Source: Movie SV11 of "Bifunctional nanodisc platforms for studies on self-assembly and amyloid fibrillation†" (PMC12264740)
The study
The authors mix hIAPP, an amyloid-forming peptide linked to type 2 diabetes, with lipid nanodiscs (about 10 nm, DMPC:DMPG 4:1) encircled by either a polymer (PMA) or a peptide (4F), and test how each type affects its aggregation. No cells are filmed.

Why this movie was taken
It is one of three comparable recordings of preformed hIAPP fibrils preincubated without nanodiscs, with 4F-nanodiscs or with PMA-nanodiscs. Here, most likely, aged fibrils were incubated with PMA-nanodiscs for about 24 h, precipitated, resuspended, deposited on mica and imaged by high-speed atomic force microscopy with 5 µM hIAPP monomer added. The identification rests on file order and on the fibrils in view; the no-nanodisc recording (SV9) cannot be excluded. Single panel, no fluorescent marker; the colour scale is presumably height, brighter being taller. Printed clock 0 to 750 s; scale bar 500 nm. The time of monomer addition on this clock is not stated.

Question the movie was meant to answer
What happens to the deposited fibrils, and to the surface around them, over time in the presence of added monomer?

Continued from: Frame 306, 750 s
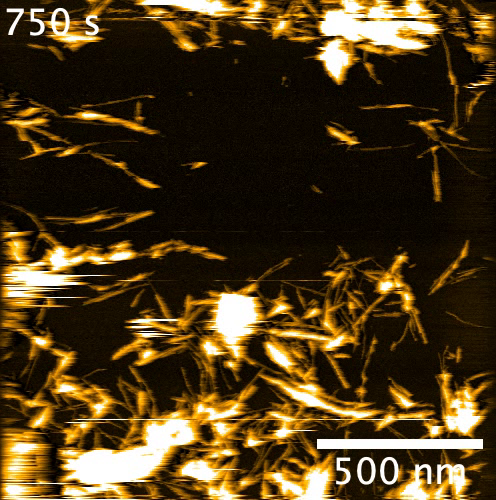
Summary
Human amylin fibrils are stacks of cross-beta peptide, and their ends can template free monomer. At 0 s the amyloid is already mature: short, stiff rods, probably broken during preparation, pile into clumps on nearly bare mica. Little changes until about 90 s, then several separate ends start to lengthen within half a minute. The upright rod in the small crossed group grows from its free end, with its base held at the crossing: about 70 nm at 90 s, 112 nm at 120 s and 215 nm at 150–165 s, peaking at 3–4 nm/s. After a pause it slows, reaches about 280 nm by 240 s and stays there. Slower growth appears elsewhere and later. A short fibril rises from the flank of the upper left-hand rod, mainly from 250 to 550 s, and the slim thread above it gains roughly 50 nm overall. The short solitary rod sprouts a slim extension from about 555 s that reaches 75 nm, and a side branch of the crossed group gains about 30 nm after 705 s. From 525 s whole bundles also arrive on the surface. Swelling of the mat, as at 570 s, reverses and reflects tip tracking.

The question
The movie answers it partly. Deposited fibrils persist, and a few ends elongate: most clearly the upright rod (90, 165 and 255 s) and the short solitary rod (540, 615 and 720 s). The kinked assembly and most other readable ends change little, though the dense mat cannot be scored. The mica gains no stable peptide film. Small particles and short strands appear on it from 480 s, and larger fibril pieces settle or are displaced there from 525 s. Dissolution is not seen. The shared start near 100 s would fit monomer arriving then, but its addition time is unknown, so the movie cannot show that added monomer caused growth. It cannot assign any nanodisc effect, because the sample identity is uncertain and no comparison is shown.

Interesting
1. Ends switch on and off separately. The upright rod bursts, pauses and then stays stalled while other ends grow, so a capped or obstructed tip is more likely than general monomer exhaustion. Alternating dwell and growth phases have been recorded at fast ends of Aβ42 fibrils (PMC7352471). I am confident of the pattern, less so of the cause. Faster scanning under constant monomer flow, with a second monomer addition during a stall, would test it.

2. New growth may be thinner than its parent. The solitary rod's extension and the tail on the fine filament are both slimmer than the fibrils they continue. Perhaps only one protofilament of a bundled seed elongates. Confidence is moderate. Height profiles and cryo-EM of seeded fibrils would test this.

3. Fibril flanks may be active too. The fibril rising from the upper left-hand rod, and a taller knot on the upright rod from 375 s, could be secondary nuclei, attached fragments or exposed ends of hidden fibrils. Confidence in their origin is low. Monomer-only and fibril-only controls, gentler imaging force and labelled monomer would distinguish these.

